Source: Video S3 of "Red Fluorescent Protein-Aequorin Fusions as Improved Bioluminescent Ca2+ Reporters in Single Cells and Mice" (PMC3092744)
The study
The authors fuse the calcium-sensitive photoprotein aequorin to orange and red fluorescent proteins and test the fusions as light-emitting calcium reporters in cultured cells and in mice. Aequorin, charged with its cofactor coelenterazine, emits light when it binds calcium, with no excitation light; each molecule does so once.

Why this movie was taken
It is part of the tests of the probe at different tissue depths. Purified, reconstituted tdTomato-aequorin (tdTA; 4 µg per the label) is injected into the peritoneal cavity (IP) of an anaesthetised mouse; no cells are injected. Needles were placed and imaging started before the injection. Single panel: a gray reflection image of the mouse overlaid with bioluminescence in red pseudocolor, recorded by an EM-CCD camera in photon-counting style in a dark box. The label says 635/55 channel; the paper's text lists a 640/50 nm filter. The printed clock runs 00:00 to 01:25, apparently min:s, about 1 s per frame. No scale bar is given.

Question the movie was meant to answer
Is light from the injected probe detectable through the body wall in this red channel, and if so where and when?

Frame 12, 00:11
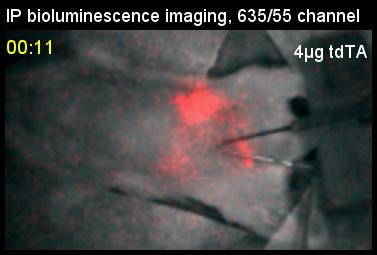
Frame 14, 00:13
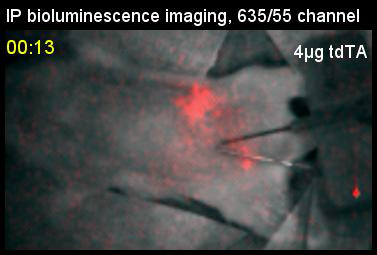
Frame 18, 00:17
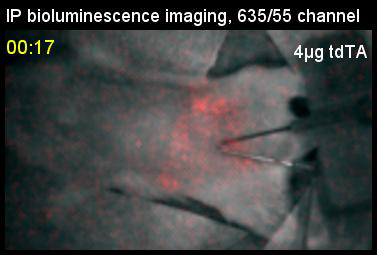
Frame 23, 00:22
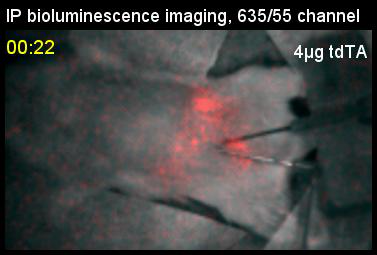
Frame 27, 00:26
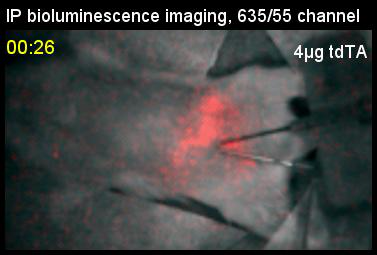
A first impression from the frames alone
The strongest emission moves in order around the needle end, in one rotational direction. Seen: the dominant site is the original core on one side of the needle (00:11 to about 00:30). It is next the second pocket beyond the tip (00:30-00:41), then the flank-side band or pocket (00:41-00:50), and last the pool beside the needle on the opposite side from the start (00:53-01:05). Sites overlap in time and no front is seen crossing between them, but neither the original core nor the second pocket becomes dominant again. Established: each aequorin molecule fires once, so every new site needs unfired probe. Inference: random stirring of separate pockets would be expected to revisit old sites. A one-way order suggests a moving outlet (needle drifting or being turned), directed displacement by gut movement, or successive filling of neighbouring spaces around a fixed outlet. The notes describe the shifts but not this overall order.

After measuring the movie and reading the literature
Injected glow shifts sides; rotation not shown
In one mouse, light from an injected calcium-sensing protein moved from one side of the needle ends to the other, mostly in one switch lasting about eight seconds, and light around both sides of the needles shows no clear rotation.

The tests that would settle the cause cannot be run: there is one mouse, no raw counts, and the gray picture is effectively static, so needle and gut movement are invisible. The other two movies show cultured cells.

Aequorin fires once per molecule, so the bright place is where unfired probe meets calcium. The first reader saw that place go round the needle end in one direction.

The coarse order is real. Among the four named sites the strongest is core, pocket, flank band, then pool. After 5-frame averaging it survived 197 of 200 jittered measurements, or 164 of 200 with the other flank site. It is not exact frame by frame: only 31 and 5 of 200 were strictly one-way, with reversals at frames 31-33 and, with the flank-pocket site, at 42-46.

A rotation is not shown. The centroid moves steadily only in frames 38-46, 8 of 8 steps, between two plateaus with 16 of 27 and 11 of 20 steps that way. Across ten patches, light gets later from the core down both sides of the needle and ends at the pool. That is a top-to-bottom shift, with a circular fit almost wholly along the vertical. One result speaks against me: the rank correlation of time with angle runs from -0.73 to +0.78 according to where the circle is cut, so that test does not exclude rotation. Four sites from the core also take this order by chance one time in six.

Successive first filling is unlikely for most sites. At frame 10 three separate bodies already shine: core, flank side and bright-needle side. Figure 6C, apparently the same animal, shows the same hot spots. The pool and tip side were not separate then. Sites dim and relight; the core rises from 91 to 146 in four frames.

The best account, inferred, is that several spaces received probe early and ran out at different times, the upper half first: the lower half's share of light goes from 0.37 to 0.93 in frames 36-48. Against simple run-down, clipped pixels in the lower half grow from 70 to 493 by frame 60, so some transfer of probe is possible. The pocket, however, fades in place.

The paper already offers diffusion and mixing, without spatial order or an IP time course. What is left as new is a coarse order and one 8-second switch in one mouse, of low interest without replicates.

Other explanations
(a) Transfer of unfired probe by gut, breathing or body-wall movement: about 20%. For: coherent 8-s switch, growing clipped area below. Against: pocket fades in place; no front followed.
(b) Moving or turning outlet: about 12%. For: one side switch, robust coarse order. Against: light spreads down both sides of the needle, several sites bright together. Cannot be seen because the gray image is static.
(c) Second needle adds calcium or fluid: about 8%. For: two needles, only the dark one labelled r-tdTA in Fig 6C; paired CaCl2 needles in Fig 5; last pool near the bright needle. Against: no second label or step.
(d) Successive first filling: about 5%. Against: core, flank side and bright-needle side already separate at f10. Still open for pool and tip side, not resolved then.
(e) Chance order: from the core, four sites fall in this order 1 time in 6 (1 in 3 for either direction); with one animal, this is not excluded as the reason for the order under any mechanism.

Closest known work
PMC3092744 (opened) is nearest: same movie, multi-site IP light, diffusion/mixing explanation. Left as new: only the coarse order and the 8-s side switch, in one mouse. PMC4930207 (passages opened): purified aequorin variants lit by tissue calcium in mouse eyes; long exposures, no sequence in space. PMC1991622 (passages opened): GFP-aequorin mice with whole-animal calcium waves; light from cells, not injectate. PMC4537489 (passages opened): follow-up Redquorin; no mouse injection in the passages read. PMC4748482 (abstract opening only): IP cells attach to organs. Searches on IP spread found no time-lapse of injectate round a needle.

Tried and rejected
My first claim that timing has no relation to angle: withdrawn, it depended on where the circle was cut. My first claim that the lower half holds a constant level: withdrawn, clipping hides growth. My first claim that all sites were lit at once: narrowed to three separate bodies at f10. Frame-exact one-way order: fails in 169 of 200 and 195 of 200 jittered trials; smoothed order survives. Needle drift: uninformative. A body-centre angle (205,145) gave 0.48 one-way steps. A check failed on import; a check's numbers were lost to warnings and rerun.

